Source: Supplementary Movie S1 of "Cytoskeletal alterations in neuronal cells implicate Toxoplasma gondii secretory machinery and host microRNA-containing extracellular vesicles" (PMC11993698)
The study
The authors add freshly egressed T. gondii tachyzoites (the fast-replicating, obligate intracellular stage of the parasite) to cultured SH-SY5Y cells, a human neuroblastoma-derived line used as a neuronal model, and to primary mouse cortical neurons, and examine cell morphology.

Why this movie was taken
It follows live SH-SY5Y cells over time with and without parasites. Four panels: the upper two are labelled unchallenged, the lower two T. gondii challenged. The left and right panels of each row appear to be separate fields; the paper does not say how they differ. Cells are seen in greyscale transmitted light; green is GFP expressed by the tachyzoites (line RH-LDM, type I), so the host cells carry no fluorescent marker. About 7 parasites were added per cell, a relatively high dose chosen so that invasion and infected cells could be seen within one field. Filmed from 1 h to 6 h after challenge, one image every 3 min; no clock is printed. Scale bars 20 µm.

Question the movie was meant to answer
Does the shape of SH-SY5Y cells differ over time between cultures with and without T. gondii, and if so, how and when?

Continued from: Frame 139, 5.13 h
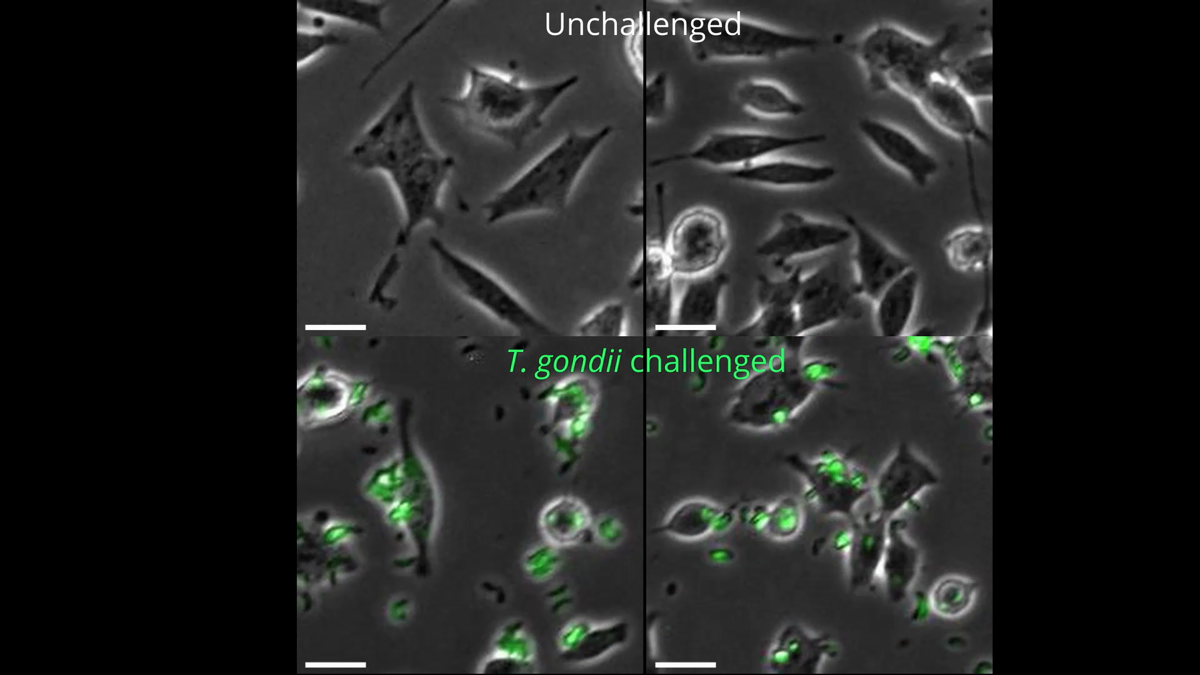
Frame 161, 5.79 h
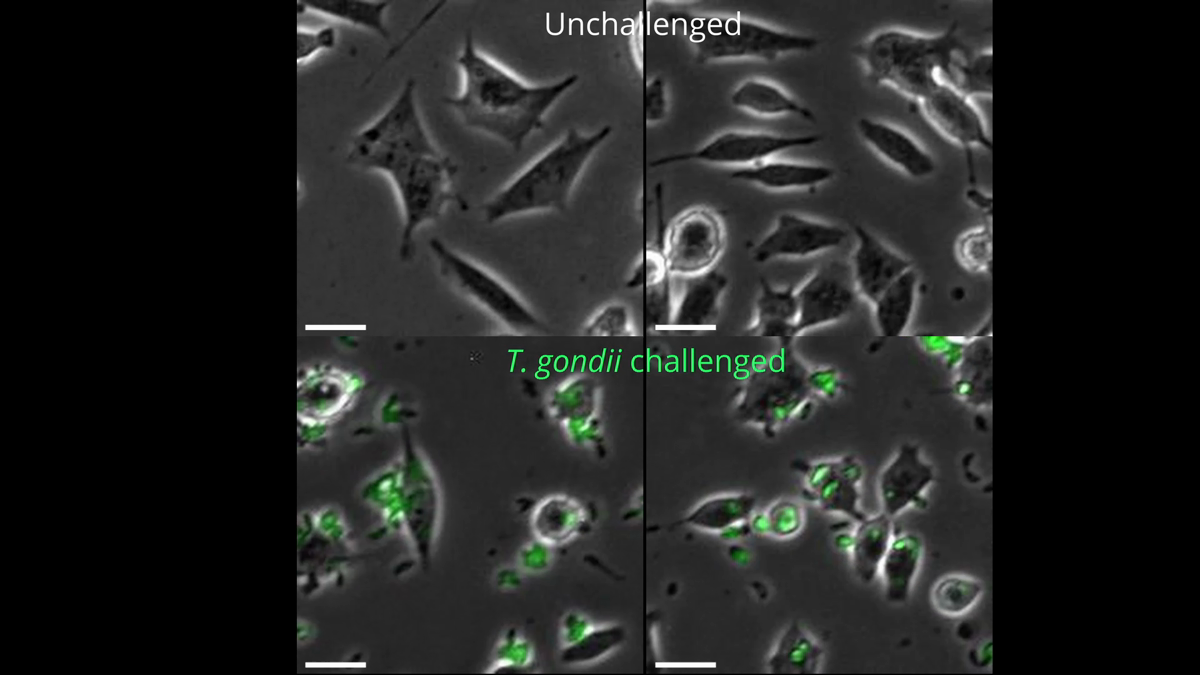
Contraction and re-spreading still run side by side as the recording nears its end. In the right challenged field, the angular host pulls in its pointed corner and becomes compact. Its crowded GFP signal resolves into several short, tachyzoite-sized bodies within the outline, consistent with internal parasites, though some may lie on top. The small GFP-rich host beside it remains a sphere, as it has since about 4 h. Two hosts below shorten into bright-edged ovals, and the large upper host narrows as its smooth margin becomes scalloped, probably through uneven retraction and parasites at its edge. The oval host instead lengthens into a spindle as the cluster at one end disperses, and a rounded cell grows a blunt point.

In the left field, the sphere stays round and undivided. The large parasite-covered host remains elongated with its clump on one flank.

Unchallenged cells favour re-spreading: the cell whose body was bright and rounded at the start sends out a new upper tip and flattens, so it has regained adhesion over hours without parasites. The small spindle lengthens its tail, and the broad cell that contracted puts out a short tip again. Loose debris drifts across these fields, so movement of free objects need not mean gliding.

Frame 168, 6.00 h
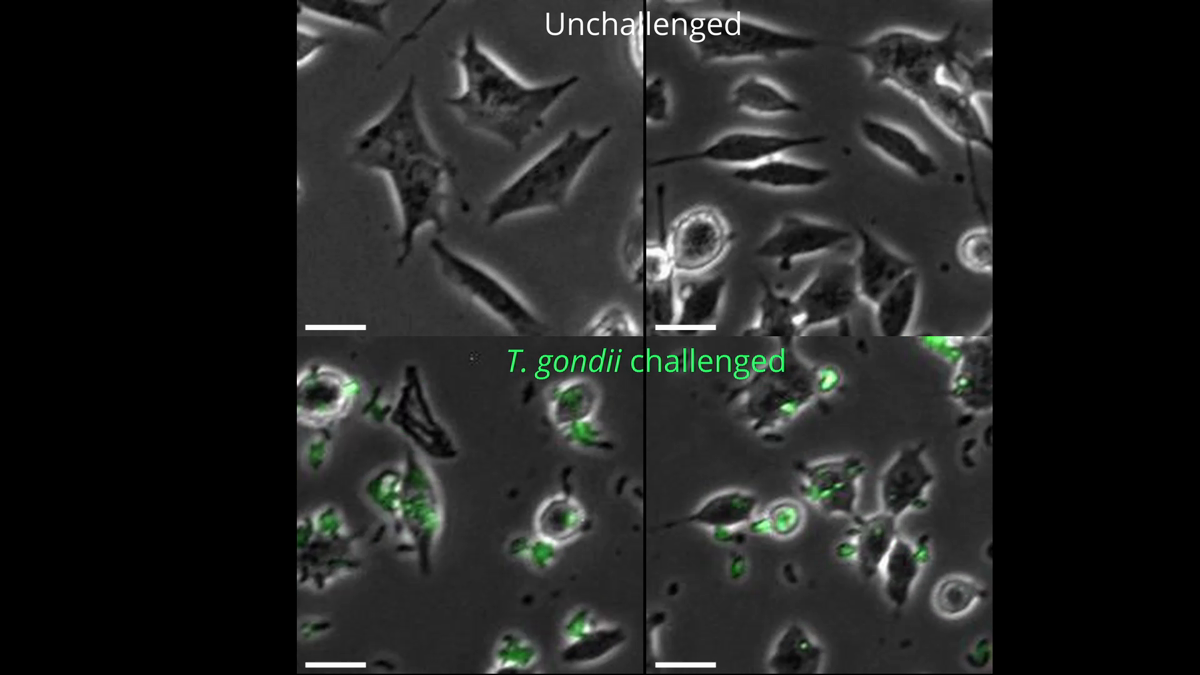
Challenged SH-SY5Y hosts end the recording still shifting between contraction and re-spreading. In the left field, the large parasite-covered host holds its long upper process until it suddenly shortens within the last 3 minutes. Cortical pull after tip detachment could explain this, but a piece of debris drifts against the tip and may have dislodged or partly hidden it. The tachyzoite clump spreads from the flank over the body, again favouring surface parasites, while the sphere stays round and undivided.

In the right field, one oval host extends a pointed lower end as GFP once overlying its top shifts to its outer edge, so overlap again fails to prove infection. The rounded cell loses its blunt point.

Unchallenged cells also remodel: one loses its tail, another extends its lower tip and a third reaches a fine process toward a neighbour. Most remain spread, whereas many challenged hosts are compact. This supports more frequent contraction with parasites, without separating contact, injection and invasion as causes.

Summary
SH-SY5Y shape reflects a balance between cortical actomyosin pull, which rounds the cell, and the adhesions and cytoskeleton that hold its body and processes spread. Both conditions shifted this balance, but visible contraction was more common with tachyzoites present. At 1.00 h most hosts still had processes while GFP-expressing parasites lay free or touched them. From 1.15 to 1.63 h several hosts withdrew processes and compacted within minutes. Another resisted until about 2.4 h, was a sphere by 2.80 h, and stayed round and undivided to 6.00 h. The small GFP-rich host rounded by 1.36 h, stayed compact, and was a GFP-filled sphere from about 4 h to the end. Other hosts reversed: one re-spread into a spindle by 3.49 h and rounded again by 4.50 h, and the first to contract became a lasting spindle by about 3.1 h. The large parasite-covered host stayed elongated, shortening at the end. Contact, injected proteins and invasion are all possible triggers, perhaps through calcium or Rho signalling, neither of which is reported here. Moving surface clumps made overlap poor evidence of infection, and neither entry nor replication was resolved.

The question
Partly. Unchallenged cells mostly stayed broad, polygonal or spindle-shaped, and one round cell flattened by 6.00 h. Challenged cells more often lost processes, reduced their spread area and rounded, starting by 1.15 h, evident by 1.63 h and continuing unevenly through 3.49, 4.50 and 6.00 h. The difference is in frequency, since some unchallenged cells also rounded and stayed round, and some challenged cells lengthened or re-spread. The movie supports an association but cannot establish cause or size of effect: it has few cells, no pre-challenge frames, unequal densities and no clear infection status for each cell. Times are also nominal: the film holds 74 distinct images, too few for 5 h at one every 3 min. Tracking many cells from before challenge would settle the question.

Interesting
First, host rounding can reverse, but not in every cell. The left-field spindle compacted, re-spread by 3.49 h and rounded again by 4.50 h; the lower host recovered from its early contraction with tachyzoites still attached, while the GFP-rich host and the left-field sphere did not re-spread. This suggests regulated tension rather than death in the cells that recovered. I am confident of the shapes, less so of the mechanism. Calcium and RhoA sensors, a viability dye and ROCK inhibition could test it.

Second, free tachyzoites lose their GFP signal. Small free bodies with clear GFP fall from about six per field in the first half hour to about one in the last, while dark ones become more numerous and the brightest signal at hosts does not fall. Free parasites may be dimming or losing viability, or the brighter ones may be the ones that reach hosts. Bleaching alone fits poorly unless parasites at hosts replace their GFP. Confidence is good for the pattern, low for the cause. A viability dye and a parasite surface stain would help.

Third, visible parasite load predicts shape poorly: the heavily covered host stayed elongated, the left-field sphere carried little GFP, yet the small GFP-rich host rounded early and stayed round. Internal load may matter more than cover. In other cells only about a quarter of firm attachments lead to invasion, and parasites also inject proteins into cells they do not enter (PMC3406079). Applying that here is speculative. Inside/outside staining, a Cre injection reporter and invasion-blocked parasites could separate these cases.

